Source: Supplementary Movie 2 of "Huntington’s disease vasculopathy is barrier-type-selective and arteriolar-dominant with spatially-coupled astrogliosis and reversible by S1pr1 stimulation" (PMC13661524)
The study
The authors use two-photon microscopy through a cranial window in anaesthetised mice, comparing wild-type with R6/2 Huntington's model mice, to test how substances cross the walls of different cortical vessels. One route studied is adsorptive-mediated transcytosis (AMT), vesicular transport of plasma proteins such as albumin across endothelial cells.

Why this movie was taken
It supports the method used to identify AMT vesicles. Albumin (BSA) carrying Alexa Fluor 488 (green) is injected into the blood; 70 kDa TRITC-dextran (red), injected later, outlines the vessel lumen. Green and red overlap appears yellow. In this assay, discrete green-only spots at the vessel wall are counted as albumin-filled AMT vesicles; spots also bright in red are treated as autofluorescent debris. Single panel; the clock runs from 0 to 229 s, about 1 s per frame. Scale bar 10 µm. The genotype, vessel type and time after injection are not stated for this movie.

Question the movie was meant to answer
How does the labelled albumin signal at the vessel wall behave over a few minutes?

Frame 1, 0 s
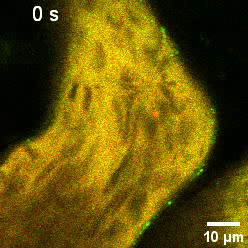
The endothelium of this brain vessel is holding both tracers in the blood while small amounts of albumin sit in its wall. Endothelial cells form a thin sheet sealed by tight junctions, so plasma proteins cross mainly in vesicles; in healthy brain, other work shows this traffic is kept low. In AMT, albumin binds the luminal membrane, is internalised, and may be carried to the tissue side or sent to lysosomes.

Here albumin and dextran fill a lumen up to roughly 45–50 µm wide, so this is a large vessel, possibly a venule, and part of another plasma-filled vessel or branch lies beside it. Dark, elongated gaps in the plasma are probably blood cells, which exclude both tracers and are drawn out along the flow during scanning. The tissue outside stays dark, with no obvious bulk leak.

Discrete albumin-only puncta line the wall, several along one side and few on the other. Because dextran came later, they probably hold albumin taken up earlier, though surface-bound albumin could look similar, and each spot may contain several vesicles below the resolution limit. A dextran-channel-rich spot within the lumen does not meet the vesicle criterion. The coming minutes test whether the wall puncta persist, move or disappear.

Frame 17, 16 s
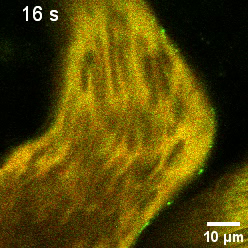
The endothelium holds most of its albumin puncta in place but carries one along the wall. A fainter punctum, between the bend's apex and the bright one just below it, slides about 1.6 µm away from the apex in 12 s, roughly 0.1 µm/s, and brightens on the way. The bright puncta only wobble together by a few tenths of a micrometre, as tissue pulsation would make them, so this slide belongs to the punctum itself. It fits a vesicle or endosome carried inside an endothelial cell; in other work, nanoparticles internalised by brain endothelium were also highly motile (PMC8257611). Albumin drifting on the cell surface is not excluded. Brain endothelium is only a few tenths of a micrometre thick, so travel along the wall can be seen here while a crossing could not.

In the lumen, blood cells change from frame to frame, appearing as separate bodies or long streaks, probably as flow speed varies relative to the scan. The dextran-channel-rich spot is already gone at 1 s, so it was probably carried by blood. A large tracer-excluding body at 8 s may be a passing leukocyte. The surrounding tissue stays dark, showing no bulk leak.

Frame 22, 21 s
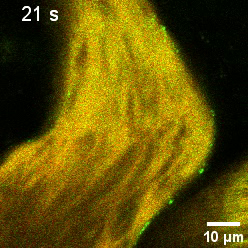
The red cells change form from second to second, while the endothelium parks the albumin punctum that had been sliding. That punctum stays within about 0.3 µm of where it stopped and dims slightly, so its earlier run was a bout of movement rather than steady drift.

At 18–20 s many blood cells appear as compact bodies, including a thin rod about 7 µm long that fits a red cell disc seen edge-on; by 21 s they are drawn into long streaks again. Flow speed probably changed, but streaks alone do not show faster flow: a scan lengthens red cells moving with it and shortens those moving against it (PMC6610068). Plasma stays relatively cell-poor along the outer bend, so the endothelium there is bathed mainly in tracer-carrying plasma.

The main wall puncta survive these changes, which supports firm attachment or internalisation. Around 19–21 s the upper-wall deposit and the second one below the bend shift together by up to about 1 µm, as tissue movement would produce. Faint albumin spots on the opposite wall stand out at 21 s, but one of them was already there, so they do not show sudden uptake. No albumin visibly enters the tissue.

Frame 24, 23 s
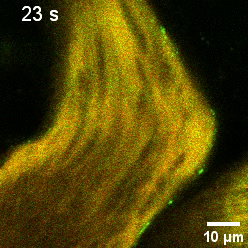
The red cells are travelling along smooth, curved paths around the bend, as expected of laminar flow. By 22 s their streaks run nearly continuously through the turn, and at 23 s they still follow the vessel's shape without visible swirling. Cells now also pass close to the wall upstream or downstream of the bend (flow direction is not shown), while the outer corner keeps a plasma-rich pocket for now, perhaps because the vessel's geometry steers cells away from it.

The endothelium keeps its main albumin puncta at the same sites whether cells or plasma run beside them, so local blood composition does not visibly set their signal over seconds. The faint albumin spot on the opposite wall weakens by 23 s, which fits a small focus change or noise better than completed transport, as no albumin appears in the tissue beyond it.

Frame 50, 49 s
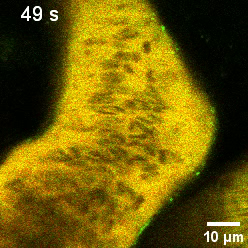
The endothelium moves several albumin puncta along its wall while the red cells in the blood gather toward midstream. Between about 18 and 32 s the second punctum below the bend slides roughly 0.8 µm toward the bend. From about 30 s the signal just below the bend shifts about 1.3 µm the opposite way and dims by about 40%. The fainter roving punctum returns toward the apex by about 2.3 µm by 40 s. The upper-wall deposit and the surrounding tissue show no net shift, so bulk tissue movement cannot explain neighbours travelling in opposite directions; transport within endothelial cells fits better. The signal just below the bend comes from closely spaced spots, so a change in their relative brightness could account for part of its shift.

From 27 to 45 s the cells alternate between compact and streaked, and at 45 s both forms appear in one image. One image per second cannot identify the rhythm behind this. By 49 s the cells form a crowded central band, many flattened across the vessel, with roughly 10–15 µm of cell-poor plasma on either side at the bend. Axial migration, loose aggregation or a cell-poor stretch of blood could explain this, though scanning can flatten moving cells. The brighter plasma probably reflects less haemoglobin in the light path. No albumin appears in the tissue.

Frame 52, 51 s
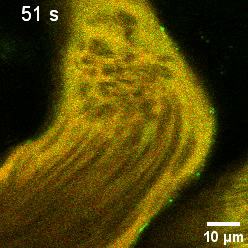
The blood's plasma-rich passage has ended within two seconds, while the endothelium keeps its albumin puncta. At 50 s a few red-cell streaks still leave broad plasma margins. By 51 s cells fill most of the lumen and the outer margin below the bend narrows to roughly 5 µm. Such a quick return favours a briefly cell-poor stretch of blood, perhaps from upstream branches, over stable axial migration. Both tracers dim together, as expected if more cells displace plasma and absorb light.

At 51 s cells are compact on one side of the bend and drawn out along it on the other. A cell's apparent length depends on its speed and direction relative to the scan, so this contrast may reflect the vessel's turn, a speed change during the image, or both.

The puncta hold their sites over these two seconds and stay distinct even as the plasma signal falls, so they are unlikely to be spill-over from the lumen. This does not separate vesicles from surface-bound albumin, and no albumin visibly enters the tissue.

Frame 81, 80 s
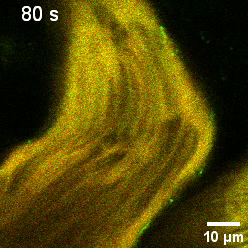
The endothelium keeps moving and rearranging its albumin while blood cells pass. Just below the bend the signal resolves into two spots about 1.1 µm apart at 52–59 s, fades to about 40% of its starting brightness by 60–69 s, then recovers at the original site by 80 s. Recovery shows that this fading was neither bleaching nor lasting release; spots moving within the cell or out of the focal plane fit better. Between 60 and 68 s the roving punctum again slides about 1.6 µm away from the apex, pauses until about 76 s and starts back. The second punctum and the bend's wall do not move with it.

The apex punctum varies from frame to frame but persists. Several deposits already spaced along the upper outer wall remain, making its signal look extended at 80 s; this is not clear new uptake.

From 56 to 61 s crowded compact cells spread close to the outer bend, and at 66 s compact cells sit inside its corner while midstream cells are streaked. This fits slower flow near the wall, though scan direction contributes. The corner is plasma-rich again by 80 s. A round body about 7 µm wide at 70 s, either a red cell face-on or a leukocyte, is absent by 75 s, so no arrest is shown. No new albumin spreads into the tissue.

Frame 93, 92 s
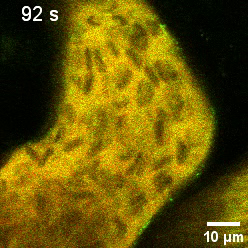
The endothelium again shifts albumin along its wall while the red cells turn from streaks into separate bodies. By 92 s the signal just below the bend has moved about 1.3 µm away from the bend, a repeat of its move before 49 s, with its brightness largely kept. The second punctum and the upper-wall deposit stay within about 0.3 µm and the tissue does not shift. Movement of vesicles inside the cell, or a change in which of the closely spaced spots dominates, therefore fits better than wall motion.

Red cells are drawn into long streaks until 86 s, compact and streaked cells coexist at 88 s, and by 90–92 s separate cells appear throughout the lumen. They are compact on both sides of the bend, where the flow runs in different directions, so scan direction alone is an unlikely cause and flow has probably slowed. At 92 s the cells lie at mixed angles, some as ovals about 5 by 7 µm and others as narrow rods, as expected of discs seen face-on and edge-on. Weak shear would leave them free to tumble and spread. A change in breathing or upstream resistance could slow flow, but neither is measured here.

The faint inner-wall spot is hard to see at 92 s but lasts through this interval when images are averaged. No albumin appears in the tissue beyond.

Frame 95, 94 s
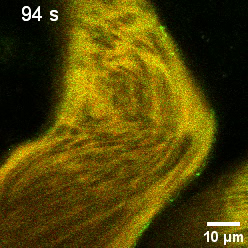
The red cells change form almost at once, while the endothelium keeps its main albumin puncta. By 93 s the separate cells have given way to long streaks through both limbs of the bend, so the compact phase that began around 90 s lasted only a few seconds. A pressure-related change in flow could act this quickly, but sampling once per second cannot establish its rhythm.

At 94 s the pattern is uneven: cells form dense streaks in the lower limb, while above it they make shorter, oblique marks and arcs around a cell-rich patch. A speed change during the scan, cells moving through the focal plane or brief recirculation could each explain this. A plasma-rich margin several micrometres wide again lines the outer corner.

The upper-wall deposit and the main puncta below the bend persist. One looks dimmer at 94 s, but brightness varies this much between single images, so this is not evidence of release. No albumin visibly enters the tissue.

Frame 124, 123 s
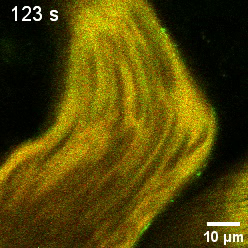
The endothelium shows an albumin punctum coming and going while its main deposits persist. On the upper outer wall, about 11 µm along from the main deposit, a faint punctum brightens from about 102 s, is clearest near 108–119 s and has weakened by 120 s. A vesicle passing through the focal plane would do this; uptake followed by loss is possible. The signal just below the bend is strong and holds its position, and the second punctum dims by roughly 40% without moving. Deposits changing differently at once argue against one focus change for the whole wall.

Red cells are compact at 97–98 s, mostly streaked at 99–108 s, separate in both limbs at 113 s, crosswise in the upper limb at 116 s and drawn out again by 118–123 s. This resembles the change around 92 s, so compact phases recur, perhaps with breathing under anaesthesia. At 104 s cells inside the outer corner are shorter than those in midstream, supporting slower flow there. The cell-rich patch with arcs at 94 s is gone by 99 s, so any recirculation was transient.

Persistent deposits may be endosomes, lysosomes or vesicle clusters; Alexa 488 stays fluorescent even in acidic compartments. Surface-bound albumin remains possible. No albumin visibly spreads into the tissue.

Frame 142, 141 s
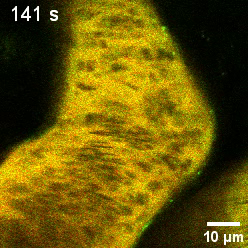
The endothelium holds its albumin deposits in place over these 18 s, but their signal is fading unevenly. The punctum just below the bend falls to about 40% of its brightness in the first 20 s and the second one to about 30%, while the upper-wall deposit keeps about 70%. Plasma and faint tissue specks do not fade with them, so a general loss of laser power or focus is unlikely. Bleaching of fixed albumin, local focus shifts and slow loss of albumin could all contribute. None moves more than about 1 µm.

Red cells are streaked along both limbs at 129 s, compact and mixed in angle by 135 s, and half compact, half streaked at 138 s. At 141 s they look flattened crosswise in both limbs, as at 49 s. Moving cells are stretched or compressed depending on their velocity relative to the scan, so this could mean faster flow or a brief backward surge as well as slowing. Both tracers brighten together at 141 s, fitting fewer red cells in the light path rather than new albumin.

At 129–132 s, cells in the outer corner stay compact while midstream cells streak, again suggesting slower flow there. Persistence in place favours a retained pool over single rapid crossings. No albumin visibly spreads into the tissue.

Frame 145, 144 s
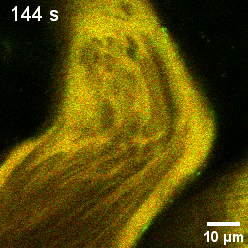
The blood passes through a cell-poor phase and then fills with streaked red cells again, while the endothelium keeps most of its albumin deposits. From 141 to 143 s, red cells thin out in the upper limb but remain crowded in the lower one. A slow stretch of cell-poor blood entering from above would fit, although one image per second does not establish flow direction. At 143 s a few cells about 5 µm wide show paler centres, as expected of the thin middle of a biconcave disc.

By 144 s long streaks fill the lower limb, while an arc along the outer side of the upper limb borders a patch of less-drawn-out cells. This resembles 94 s, so the pattern recurs; acceleration during the scan or locally slower flow could produce it. A plasma margin of several micrometres lines the outer bend.

The upper-wall deposit and the punctum just below the bend persist; the next one, already dim, is hard to see in single images at 144 s, which does not show release. No albumin visibly enters the tissue.

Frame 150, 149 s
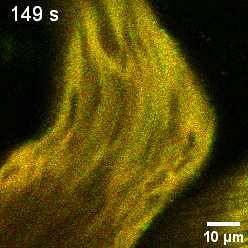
The blood slows briefly and then speeds up again, while the endothelium keeps its main albumin deposits. Red cells are drawn into long streaks through both limbs at 146 s, appear as separate discs and rods at mixed angles at 147 and 148 s, and streak again by 149 s. At 148 s several are about 5–7 µm across, close to a mouse red cell's true size. Scan compression would flatten them in one direction, so real slowing is the better reading here. The apparent rhythm may still mislead: anaesthetised mice usually breathe faster than once per second, so this sampling could turn rapid pulsation into seemingly slow cycles.

The second punctum below the bend, which faded at 144 s, is back by 145 s, supporting focus movement or noise over release. The lowest punctum persists throughout, and the upper-wall deposit stays at its site but weakens at 149 s. No albumin visibly enters the tissue.

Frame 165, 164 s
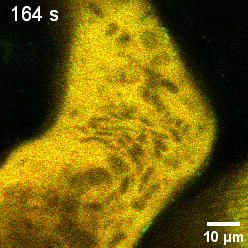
The upper-wall endothelium loses much of its main albumin signal over these 15 s, while the blood moves from cell-rich streaks into another cell-poor phase. The upper deposit stays at about half its brightness before 145 s, and a neighbouring spot about 2 µm along is now as bright. The neighbour has not faded with it, so local movement, loss from that compartment or a slight tilt of the wall could explain this better than a general focus change. The deposits below the bend are weak but still in place, and the lowest cluster remains clear.

Red cells streak around the bend until 159 s, when compact ones appear in the upper limb. By 162 s they are mostly compact and mixed in angle, and at 164 s plasma fills much of the inner side. Discs about 4–6 µm across suggest real slowing. Thin, crosswise, roughly parallel cells at the bend could be edge-on discs in a loose stack, or scan-compressed moving cells.

Both tracers brighten together at 164 s, fitting fewer cells in the light path. The inner lower limb stays dim throughout, so its darkness may partly reflect depth or absorption. At 156 s a cell passes beside the upper-wall deposit without removing it. Brighter plasma brings no clear new wall puncta, and no albumin visibly enters the tissue.

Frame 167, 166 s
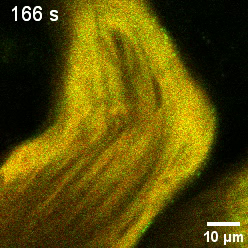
The blood speeds up within about two seconds, while the endothelium keeps its main albumin deposits. At 165 s red cells near both walls of the bend are still short, roughly 5–8 µm long, while those in midstream have already blurred together. By 166 s long streaks run through both limbs. Short cells beside both walls at 165 s support a shear profile with slower flow at the endothelium, which I had inferred earlier mainly from the outer corner.

At 166 s red cells are concentrated away from the outer corner, leaving a plasma pocket up to about 14 µm wide, and few are distinct along the inner wall. Cells were near both walls a second earlier, so these margins again look transient. Both tracers dim from 164 s, fitting more red cells in the light path.

The upper-wall deposit, the punctum just below the bend and the lowest one all persist at their sites, so this change in flow shows no visible release or uptake, and no albumin visibly enters the tissue.

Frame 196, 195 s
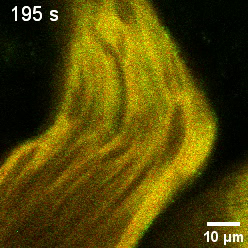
The blood keeps alternating between red-cell patterns, while the endothelium retains its albumin deposits at weaker signal. Red cells are separate and mixed in angle at 171 and 185 s, but drawn out through both limbs at 180 and 195 s. At 176 and 190 s they streak above the bend and look shorter or crowded below it, consistent with speed changing during a single scan. At 195 s a body about 5 by 15 µm lies inside the outer corner; it is absent at 190 s, so it is probably one or more passing cells, and no arrest is shown.

The upper-wall deposit and the punctum just below the bend have fallen to about a third of their starting signal, and the second punctum is close to noise. Faint albumin spots show at the apex. The lowest deposit, a cluster about 5 µm long, still has more than half its starting signal and remains at its site through 195 s, although it is hard to see in single images. Bleaching, focus or slow release could cause such uneven fading. Dark tissue does not exclude release, because albumin from a few vesicles could dilute below detection. No bulk leak appears.

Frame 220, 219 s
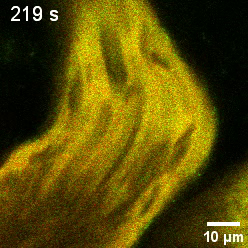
The endothelium still holds albumin at its most reliable wall sites, while the blood beside it keeps changing pattern. The punctum just below the bend stays in place at 219 s, so albumin has been held there for more than three and a half minutes. The lowest cluster also remains, at a little over half its starting signal. The upper-wall deposit is weaker and more diffuse. Around 210–214 s a faint extra spot appears between the apex and the punctum just below the bend, then is lost by 219 s; it is close to noise, so a passing vesicle is only a guess. Because signals come and go like this, a count from one image could miss stored albumin.

Red cells streak at 199 s, lie compact and crosswise in the upper limb at 203 s, and are mostly compact in both limbs at 215 s. At 211 s cells by the outer corner stay short while midstream cells streak, again fitting slower flow near the wall. By 219 s cells are drawn out again. A body about 6 by 18 µm there could be a stretched leukocyte or several red cells. The elongated body seen at 195 s is gone by 199 s, confirming passage. No bulk leak appears.

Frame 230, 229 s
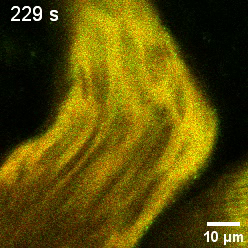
The endothelium ends the movie with albumin still at its main wall sites, though less brightly than at the start. The punctum just below the bend is sharp at 224 s and lies roughly 1 µm farther from the bend by 227–229 s. The whole tissue shifts by about 0.4 µm at the same time, so only part of this move can belong to the punctum. The lowest cluster persists at its site with about half its starting signal, and the upper-wall deposit remains faint.

Red cells streak through both limbs at 221–224 s. At 226 s those by the outer corner are short while midstream cells streak, then separate discs and rods fill the lumen at 227 s, one with a paler centre, before streaks return by 229 s. The deposits outlast yet another change in red-cell pattern.

Over nearly four minutes, the wall therefore holds an albumin pool that stays at the same sites but is neither motionless nor constant: individual puncta slide 1–2 µm along the endothelium and most fade to a quarter to a half of their first signal. That behaviour favours vesicles or endosomes inside the cells. Surface binding is not excluded, and transcytosis itself is not shown: no punctum visibly crosses, and no bulk leak appears.

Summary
The endothelium separates flowing plasma from brain tissue and holds small amounts of albumin at its wall. At 0 s, albumin and dextran fill a large vessel, while discrete albumin-only deposits line its outer wall. These may be vesicles, endosomes or vesicle clusters holding albumin taken up before dextran was injected, although surface-bound albumin could look the same.

Some puncta move along the wall. A faint one near the bend slides about 1.6 µm in 12 s, returns about 2.5 µm by 40 s and repeats the outward trip at 60–68 s. Between about 18 and 49 s two neighbours shift about 1 µm in opposite directions while the tissue stays still. Others, such as the upper-wall deposit and the lowest cluster, hold their sites.

Most deposits also fade, to roughly a quarter to a half of their first signal by the end. Red cells, which exclude both tracers, alternate between compact and streaked throughout. The tissue shows no visible bulk leak, so the barrier remains broadly intact to both tracers.

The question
Albumin at the wall behaves as a persistent pool of discrete spots, some anchored and some moving 1–2 µm back and forth along the endothelium within seconds to tens of seconds. Because neighbours move in opposite directions, bulk tissue movement cannot explain this, although it does add a shared wobble of a few tenths of a micrometre and a drift of about 0.5 µm after 80 s. Such motion fits vesicle traffic inside cells; in other work, nanoparticles internalised by brain endothelium were also motile (PMC8257611). The signal is less constant: the punctum just below the bend falls by 60–69 s and recovers by 100–119 s, so bleaching alone cannot explain it, while the overall decline may include bleaching, local focus shifts or release. No deposit visibly crosses the endothelium, so the movie supports identifying candidate AMT vesicles but does not demonstrate transcytosis or measure its rate.

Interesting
1. One punctum runs outward and back along the wall at about 0.1 µm/s (0–12, 28–40, 60–68 s). Movement in both directions suggests transport along the cytoskeleton rather than dragging by flow, though flow direction is not shown. Confidence is high for the movement and low for its motor. Faster three-dimensional imaging with microtubule disruption would test it.

2. Deposits fade at different rates while plasma and tissue specks keep their brightness: the lowest cluster keeps about half its signal, the second punctum below the bend about a quarter or less. Confidence is high for the unevenness and low for its cause. Repeating the movie at lower laser dose, with focal stacks, would separate bleaching, focus and release.

3. Plasma brightness, which rises when red cells are few, repeats about every 7 s, and the compact-to-streaked alternation about every 23 s. This suggests a regular pulsation, but at one image per second breathing or heartbeat could be disguised as slower rhythms. Confidence is high for regularity and low for its cause. Fast line scans with physiological recordings would resolve it.

4. The outer wall carries most of the deposits, while the inner wall shows few. Endothelial differences could favour uptake there, but the inner wall is blurrier and may be tilted. The small specks in the tissue are about equally bright in both channels, so they are probably autofluorescent debris; the faint patch outside the inner wall also signals in both channels and stays constant, so it need not be albumin. Confidence is low for the biology. Imaging before albumin injection would test it.

